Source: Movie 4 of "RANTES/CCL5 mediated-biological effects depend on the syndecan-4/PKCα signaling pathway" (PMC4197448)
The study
The authors express normal or mutated syndecan-4, a transmembrane heparan sulfate proteoglycan, in cultured human umbilical vein endothelial cells (HUV-EC-C) and test how the cells respond to RANTES/CCL5.

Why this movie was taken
It follows syndecan-4 and the kinase PKCα together in living cells. Cells were co-transfected with GFP-tagged syndecan-4 L188QQ, a cytoplasmic-tail mutant with reduced affinity for the lipid PIP2, and with PKCα-DsRed2. Left panel: green, syndecan-4 mutant. Right panel: red, PKCα, apparently the same field. Live laser scanning confocal microscopy, ×400, with RANTES/CCL5 (3 nM in the study) stimulation for 15 min. Frame interval, exact time of chemokine addition and scale are not given.

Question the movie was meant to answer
Where are the mutant syndecan-4 and PKCα in the cells, and does the distribution of either change during RANTES/CCL5 stimulation?

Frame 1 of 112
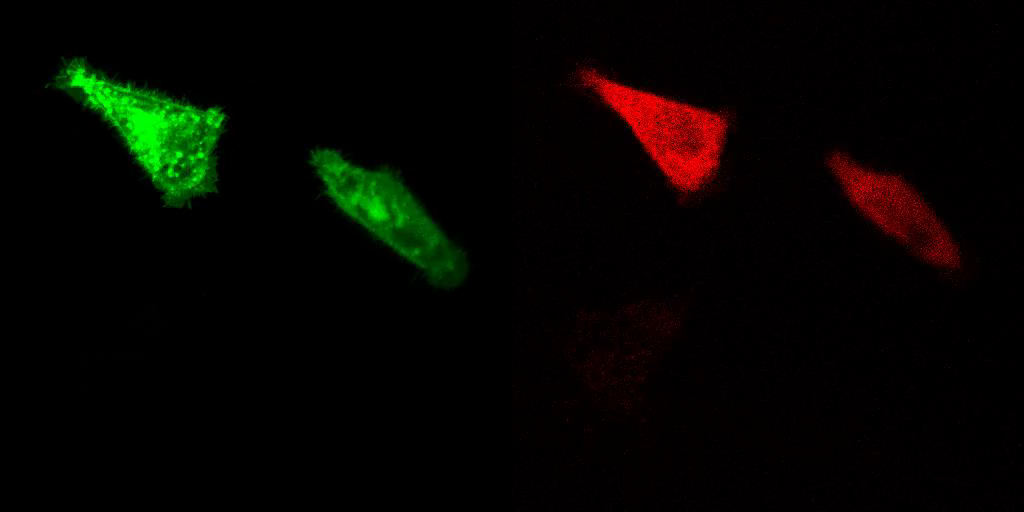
Two endothelial cells carry both halves of a membrane signalling pair: syndecan-4, whose heparan sulfate chains can capture chemokines such as RANTES/CCL5, and PKCα, a kinase that shuttles between cytosol and membrane. In other work, a syndecan-4 tail dimer assembles with PIP2, and this complex binds and activates PKCα (PMC8268284), while calcium and diacylglycerol can bring the kinase to the membrane independently. The L188QQ tail binds PIP2 poorly, so the experiment asks whether chemokine stimulation still redistributes either protein when this link is weakened.

At this starting point the two proteins occupy largely different compartments. Mutant syndecan-4 reaches the surface, where it outlines fine spiky protrusions, probably filopodia or retraction fibres. It also fills bright puncta and a dense central mass in the stronger-expressing, wedge-shaped cell, probably endosomes and Golgi or other secretory membranes, perhaps enlarged by overexpression. PKCα is spread through the cytoplasm, weaker over a rounded area that is probably the nucleus, with no bright rim and little signal in the protrusions. That fits a mainly cytosolic, unrecruited kinase, though whether chemokine is already present is unknown. A third, very faint cell gives only grainy signal in the PKCα channel and no detectable syndecan-4; it may express little kinase or simply be autofluorescent.

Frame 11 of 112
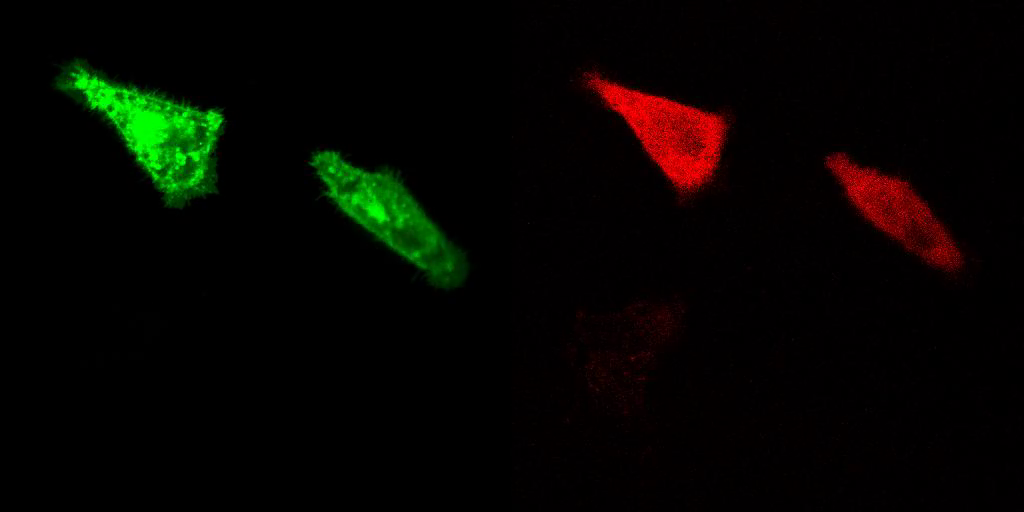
PKCα stays mainly cytosolic over this interval, with no sign that either cell has begun recruiting it to the plasma membrane. It still fills the cell bodies without forming a bright rim or tracing the spikes marked by syndecan-4. The probable nucleus now stands out as a darker area in both cells, including toward the far end of the elongated one, whose PKCα signal is also slightly stronger. The faint third cell looks crisper too, so a small focus shift explains this better than nuclear export or new kinase.

Mutant syndecan-4 is more mobile: puncta rearrange in the wedge-shaped cell and become clearer in the narrow end of the elongated cell, while the dense central pools persist. This is probably ordinary vesicle traffic, and focus may add to it; no net shift between surface and interior is evident. The surface spikes remain, so the cells keep their overall shape and attachment, apart from a slight pull-back at the wedge-shaped cell's narrow tip.

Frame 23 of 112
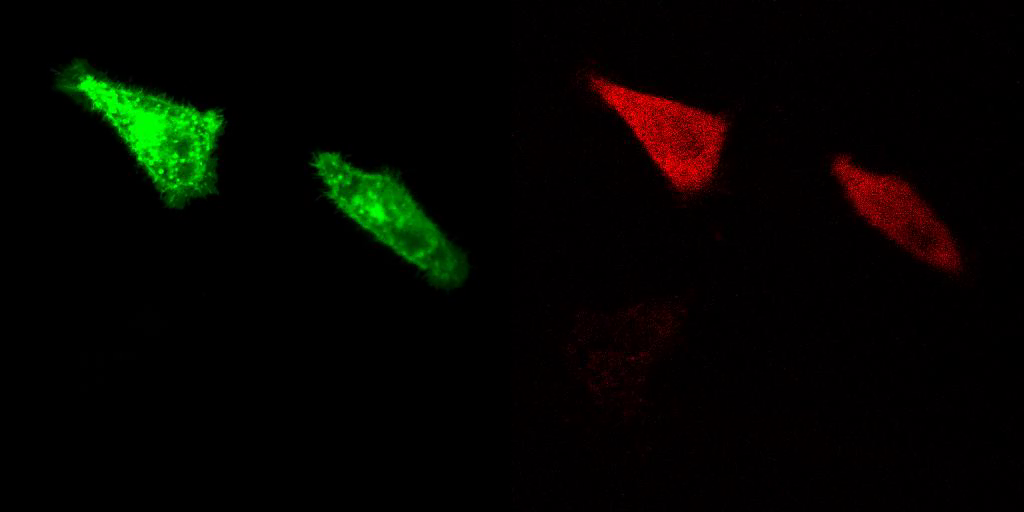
PKCα remains a cytosolic pool with no visible recruitment to the membrane. In the elongated cell its signal peaks soon after the last note while syndecan-4 dips and blurs; then syndecan-4 brightens and sharpens as PKCα falls. The two proteins changing in opposite directions across the whole cell fits a shifting optical plane. In the wedge-shaped cell PKCα instead fades steadily, by about a fifth. Its distribution from edge to interior is unchanged and no PKCα-filled spikes appear, so translocation to the visible margin does not account for the loss. Bleaching probably contributes, although the faint third cell does not dim with it, so kinase leaving the optical plane cannot be ruled out.

Mutant syndecan-4 keeps both its surface and internal pools. In the wedge-shaped cell, irregular patches give way to smaller, more separate puncta, which suggests continuing endosomal or secretory traffic, though sharper focus could also resolve clustered vesicles. At this cell's narrow tip, bright syndecan-4 puncta and PKCα lie slightly farther back, while a dim, spiky syndecan-4 margin remains. Vesicles and cytosol may be leaving a thin, still-attached tip, so the earlier pull-back probably involved the cell's contents more than its membrane edge.

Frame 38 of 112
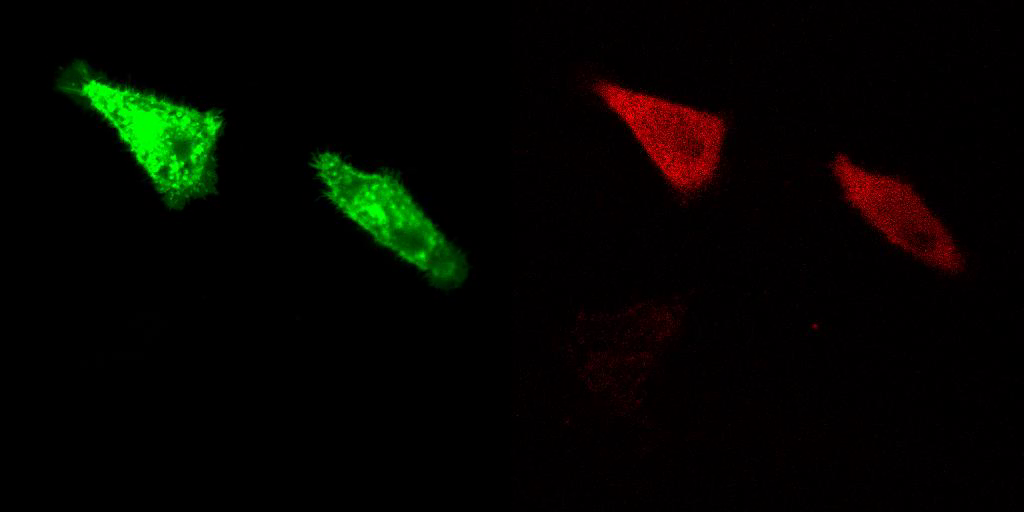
PKCα remains cytosolic and continues its slow fade in the wedge-shaped cell, by a further tenth or so over this interval. A small rise partway through, shared by both cells, does not last. The overall decline therefore does not reverse, which argues for bleaching or another gradual loss from the optical plane, with focus adding the brief fluctuations. The kinase is clearly reduced over an oval area in both cells, matching a gap in syndecan-4, as expected for a nucleus that excludes both proteins. No rim forms, and PKCα stays weak in the syndecan-4-marked spikes.

Mutant syndecan-4 still occupies the surface and the central pool. Its puncta sharpen and brighten in the elongated cell, including beside the nucleus, while the separate puncta in the wedge-shaped cell blend back into irregular patches. This reversal argues against a one-way dispersal of vesicles; ongoing traffic plus small focus changes is more likely.

The wedge-shaped cell's narrow tip continues its slow change: bright syndecan-4 and PKCα withdraw slightly farther, leaving a dim syndecan-4 membrane margin in place. Cytoplasm is probably draining from a still-attached tip, perhaps through local contraction; a link to chemokine cannot be established.

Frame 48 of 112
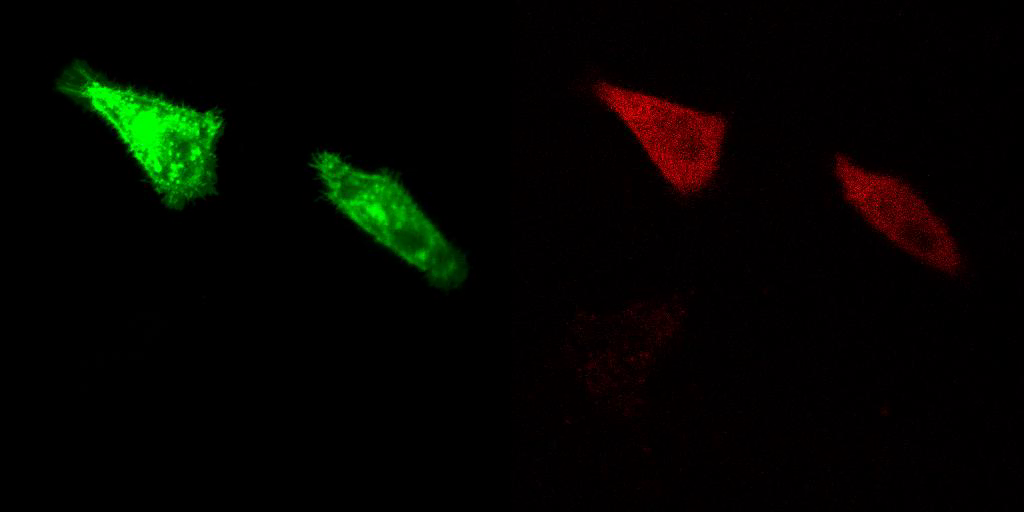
PKCα still shows no lasting recruitment. It fills the cytoplasm of both cells around a dim nuclear area, without gaining a rim or entering the syndecan-4-marked spikes. Its signal weakens slightly and unevenly, most clearly in the elongated cell, where syndecan-4 fades too. A loss shared by both proteins fits focus drift or bleaching better than kinase translocation.

Mutant syndecan-4 again resolves into separate bright puncta in the broad end of the wedge-shaped cell, some now lying over or beside the nuclear gap, while the dense central pool persists. These are probably endosomal or secretory vesicles coming into the optical plane as well as moving, since this pattern has already appeared and reversed once.

At that cell's narrow tip, syndecan-4 now marks fine streaks fanning from the bright cytoplasm into the dim margin. They may be retraction fibres or membrane folds, supporting the idea of a thin tip that is still attached. PKCα remains weak there, and its main edge barely moves, so the earlier withdrawal has slowed.

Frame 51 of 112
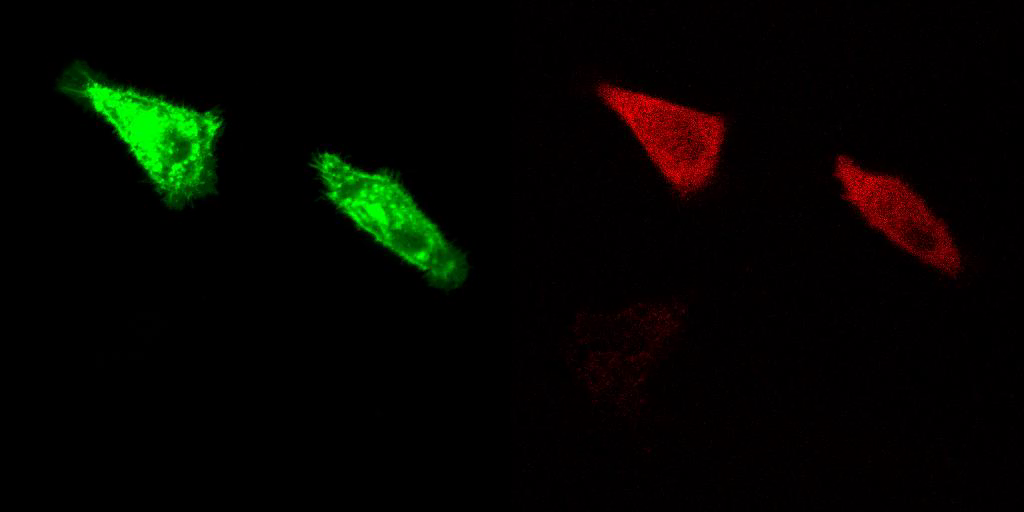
Both proteins regain signal together in the elongated cell, while PKCα still forms no continuous rim. Mutant syndecan-4 brightens at the surface, in the puncta and in the central pool alike, around a sharper nuclear gap. PKCα strengthens by about a third and fills the irregular narrow end more clearly; it also rises, by less, in the wedge-shaped cell and the faint third cell. A parallel gain across compartments and cells in a single step fits a return of focus better than new protein delivery or kinase recruitment. It also means that much of the dimming noted at frame 48 was focus drift, since bleaching would not reverse like this.

In the wedge-shaped cell, the separate syndecan-4 puncta blend back into a more continuous network around a clear nuclear gap, which PKCα shares. This repeats the earlier reversal, so the optical plane is probably cutting through a different level of the same vesicle population. The dim, streaked margin at its narrow tip remains, with no clear further withdrawal. Neither protein shows a net redistribution attributable to chemokine.

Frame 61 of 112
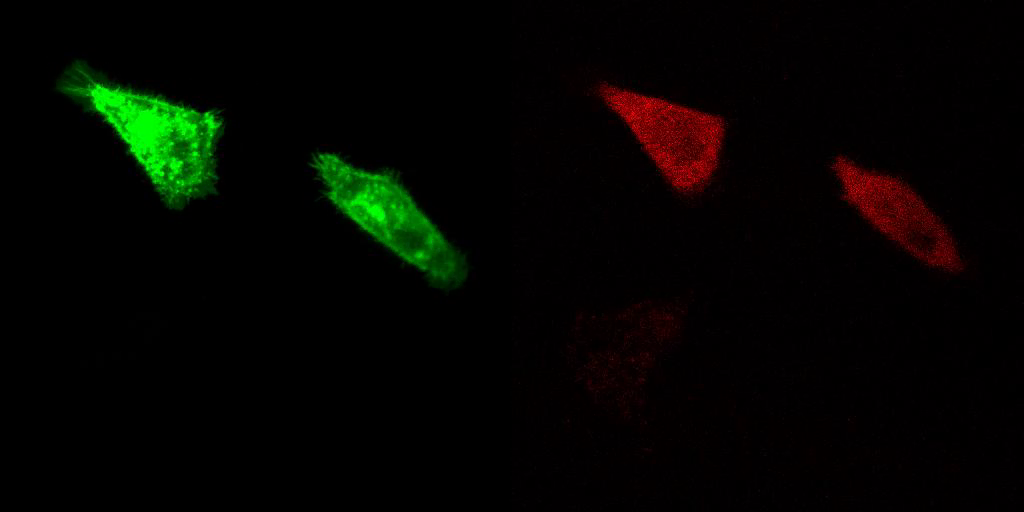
PKCα remains a cytosolic pool, and the mutant syndecan-4 shows no sign of being cleared from the surface. In the elongated cell, syndecan-4 stays bright for the first half of the interval, then dims at its edges, puncta and central pool together, and many puncta blur into a diffuse background. Chemokine-driven endocytosis should instead move signal from the edge into vesicles, so this is more likely another focus drift. PKCα weakens at the same moment in both cells, but forms no rim and does not fill the spikes.

The wedge-shaped cell again shows separate syndecan-4 puncta, some over the nuclear gap. This repeats the frame 48 pattern: one cell's vesicles sharpen as the other dims, probably because the optical plane cuts the two cells at different heights.

At the wedge-shaped cell's narrow tip, syndecan-4 streaks stand out more clearly across the dim margin, whose outer edge holds its place. Retraction fibres or folds in a thin, still-attached tip remain the likely explanation; PKCα is barely detectable there.

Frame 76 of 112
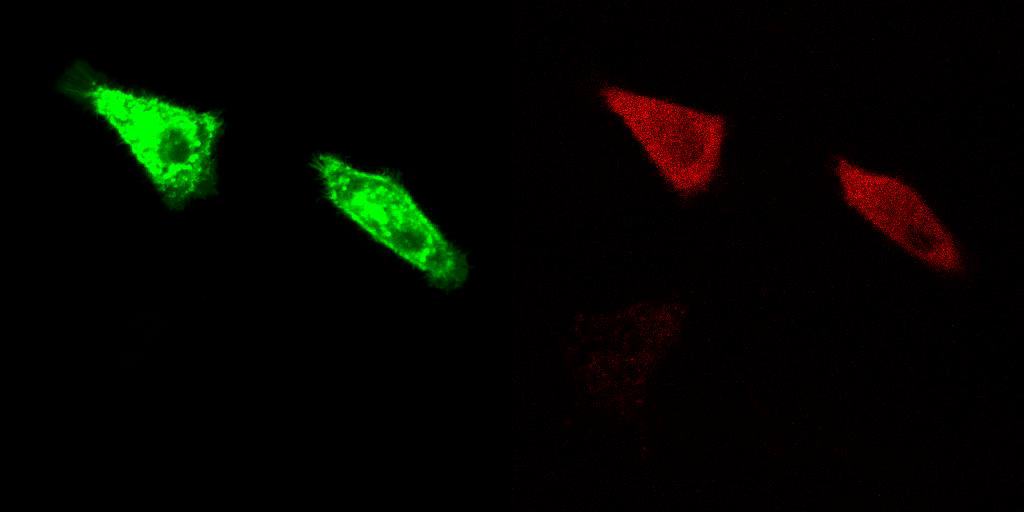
PKCα stays cytosolic, and mutant syndecan-4 keeps both its surface and vesicle pools. In the elongated cell, syndecan-4 brightens, fades, partly recovers, fades again and ends bright and sharply punctate, each time at the edge, puncta and central pool together. Such repeated reversals fit a fluctuating optical plane better than cycles of endocytosis and delivery. The edge gains most in the last step, so some delivery of syndecan-4 to the surface cannot be excluded.

By the end, both proteins leave a clear nuclear gap in the two cells. The wedge-shaped cell's syndecan-4 puncta merge again into a network while the elongated cell's puncta sharpen, supporting the idea that the plane cuts them at different heights. PKCα gains no continuous rim and remains weak in the spikes.

At the wedge-shaped cell's narrow tip, bright syndecan-4 and PKCα draw back a little farther, so cytoplasm is still leaving this end. The syndecan-4 margin and streaks fade, but the outer edge nearly holds its place; the thin membrane is probably going out of focus rather than detaching.

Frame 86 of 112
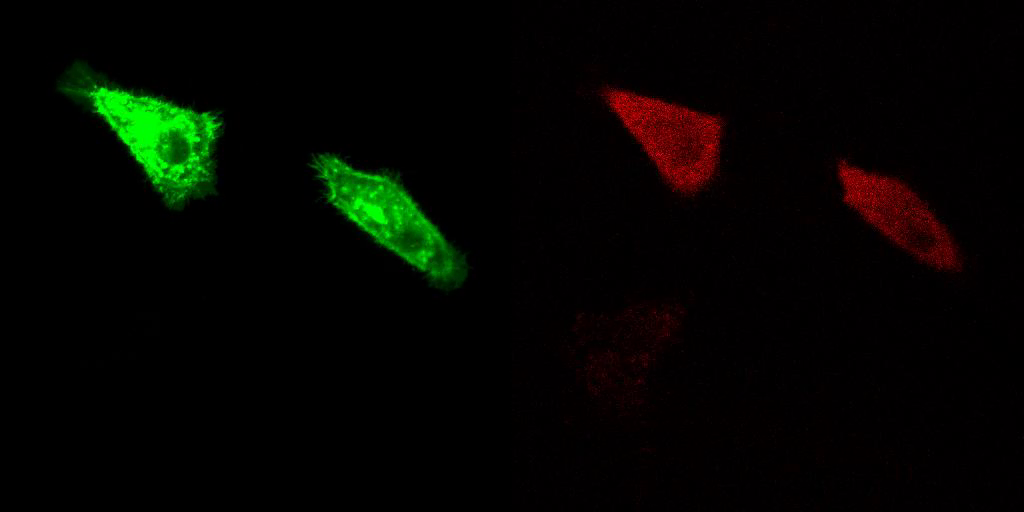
PKCα remains cytosolic and unrecruited, while mutant syndecan-4 keeps its surface and vesicle pools. In the elongated cell, syndecan-4 dims at the edge and over the vesicle-rich interior together: broad bright patches shrink into smaller, separate puncta around a persistent, more compact central pool, while the spikes stay visible. Because the edge does not gain what the interior loses, this is not evidence of vesicles delivering syndecan-4 to the surface. The PKCα nuclear shadow softens slightly in both cells too, so the optical plane has probably moved.

The elongated cell's edge beside its narrow end becomes slightly indented in both proteins, possibly a small local retraction between attached spikes. PKCα also ends a little farther back from the narrow tip, so cytoplasm may be starting to leave this end. The opposite, rounded end keeps a dim syndecan-4 fringe with little PKCα, probably thin membrane with little cytoplasm.

The wedge-shaped cell's puncta and spikes sharpen slightly, so the two cells do not always change in opposite directions. Its dim tip margin persists, supporting continued attachment.

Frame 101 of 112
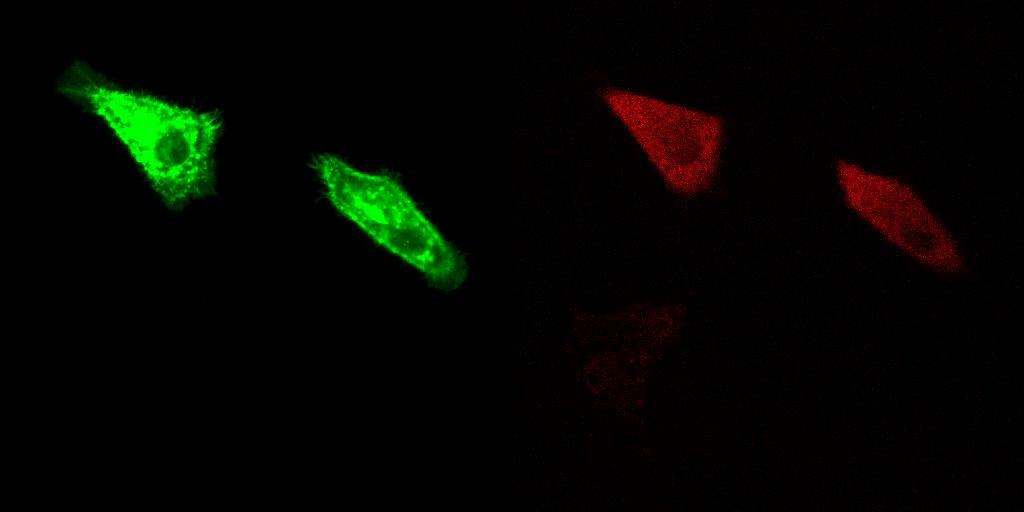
PKCα is still a cytosolic pool as the recording nears its end, with no rim and little signal in the syndecan-4-marked spikes. Its nuclear gap sharpens slightly in the wedge-shaped cell only, and the overall signal keeps drifting down, so nothing here points to a chemokine-driven change in the kinase.

Mutant syndecan-4 in the elongated cell dims over most of the interval, then recovers abruptly at the edge, puncta and central pool together. This repeats the earlier reversals and fits a shift in optical plane. Beneath the fluctuations, however, the edge now holds a larger share of the signal than it did at a similar overall brightness at frame 51. Syndecan-4 may be accumulating slowly at this cell's surface, or the plane may be settling where the edge is sharper; PKCα shows no matching gain.

The small indentation beside the elongated cell's narrow end fills out early in the interval, in both proteins. The change is slight and reversible, more like local edge fluctuation between attached spikes than sustained extension. The wedge-shaped cell's streaked tip margin holds its place.

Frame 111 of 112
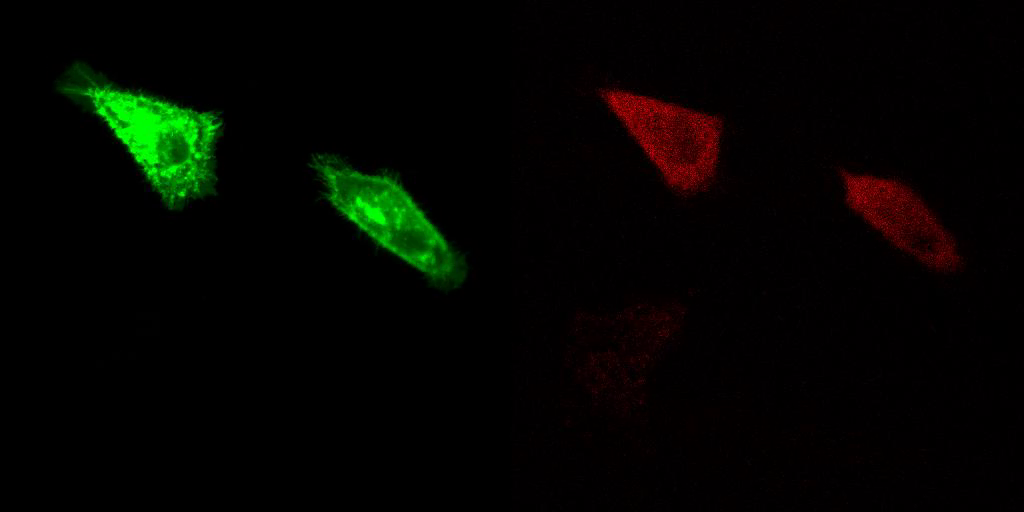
The elongated cell pulls its contents back from its narrow end in a quick step midway through this last interval. PKCα-containing cytoplasm withdraws first, and syndecan-4's bright edge follows in the next image, leaving a dim, spiky membrane margin whose outer limit stays in place. Because both proteins shift at this end while the opposite, rounded end stays put, focus drift alone is a poor explanation. Local actomyosin contraction is probably drawing cytoplasm away from a still-attached fringe, as suggested at the wedge-shaped cell's tip.

Elsewhere, the elongated cell's syndecan-4 edge and puncta dim while the central pool persists, so focus probably contributes. The wedge-shaped cell's puncta and tip streaks sharpen.

As the recording ends, PKCα remains cytosolic without a rim, and the mutant syndecan-4 keeps its surface and internal pools. This fits weakened PIP2-dependent recruitment, but with two cells, no unstimulated control and unknown chemokine timing, this movie alone cannot assign the lack of response to L188QQ.

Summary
Syndecan-4 is a membrane proteoglycan that can capture chemokines outside the cell. In other work, its tail binds PIP2 and activates PKCα (PMC8268284); the L188QQ tail binds PIP2 poorly. Here the mutant still reaches the surface, where it marks edges and fine spikes, and it fills puncta and a central pool, probably endosomal and secretory membranes. PKCα fills the cytoplasm around a dim nucleus.

That arrangement broadly persists from frame 1 to 111. Syndecan-4 puncta separate and merge, and brightness rises and falls repeatedly (for example frames 48–51 and 61–76), probably through vesicle traffic combined with focus drift. PKCα fades by about half in the wedge-shaped cell, mostly after frame 13, without appearing at the visible membrane. Bleaching probably contributes, but the faint third cell does not fade, perhaps because its signal is partly autofluorescence.

The clearest change is in cell shape. The wedge-shaped cell's narrow tip loses cytoplasm gradually up to about frame 76, over roughly a seventh of the cell's length, leaving a thin, streaked syndecan-4 margin. The elongated cell's narrow end loses PKCα-containing cytoplasm slowly, then in a quick step between frames 103 and 108. Each image is held for two or three frames, giving 45 separate images; if they span the full 15 min, they are about 20 s apart.

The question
The movie answers this partly. Mutant syndecan-4 occupies the surface, spikes, puncta and a central pool, while PKCα is mainly cytosolic (frames 1, 38, 51). PKCα shows no recruitment to the visible cell edge: it gains no continuous rim and stays weak in the spikes to the end. Syndecan-4 is not cleared from the surface; in the elongated cell its edge share rises modestly and gradually (frames 16, 51, 101), though focus could contribute. The withdrawals move both proteins with the cytoplasm, so they are not recruitment.

The companion wild-type movie gives a useful contrast. There, small PKCα patches appear just outside the main cell body at an edge its authors marked (its frames 76–86), and no comparable sustained patches appear here. Even so, that wild-type cell has no continuous rim either, and only a few cells are shown per construct. Small translocation, or movement to membrane outside the optical plane, could be missed. With chemokine timing unknown and no unstimulated control, the contrast supports but does not prove an effect of L188QQ.

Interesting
1. Both co-expressing cells withdraw cytoplasm from a narrow end, and these ends face the same way (frames 1, 38, 76, 111). The companion wild-type cell also retracts a long process, leaving thin fibres, so withdrawal does not require the mutation. It could be tail contraction, a directional response or chance. Withdrawal is fairly certain; its cause is not. Test with myosin or ROCK inhibitors, and vehicle addition or controlled chemokine gradients.

2. The withdrawn ends keep a spiky or streaked syndecan-4 margin with little PKCα (frames 38, 61, 111). Syndecan-4 may remain in adherent membrane or retraction fibres, or the margin may simply be too thin to hold visible cytosol. I am moderately confident it is attached. Test with TIRF imaging, a membrane dye, a cytosolic marker and paxillin.

3. In the elongated cell, the syndecan-4 edge brightens relative to the interior over the recording, more than PKCα does (frames 16, 51, 101). This could be delivery to the surface, slower uptake of a mutant that signals poorly, or a drifting optical plane; confidence is low to moderate because only one cell can be judged. Test with z-stacks, a surface label, a membrane dye and photoactivated syndecan-4.

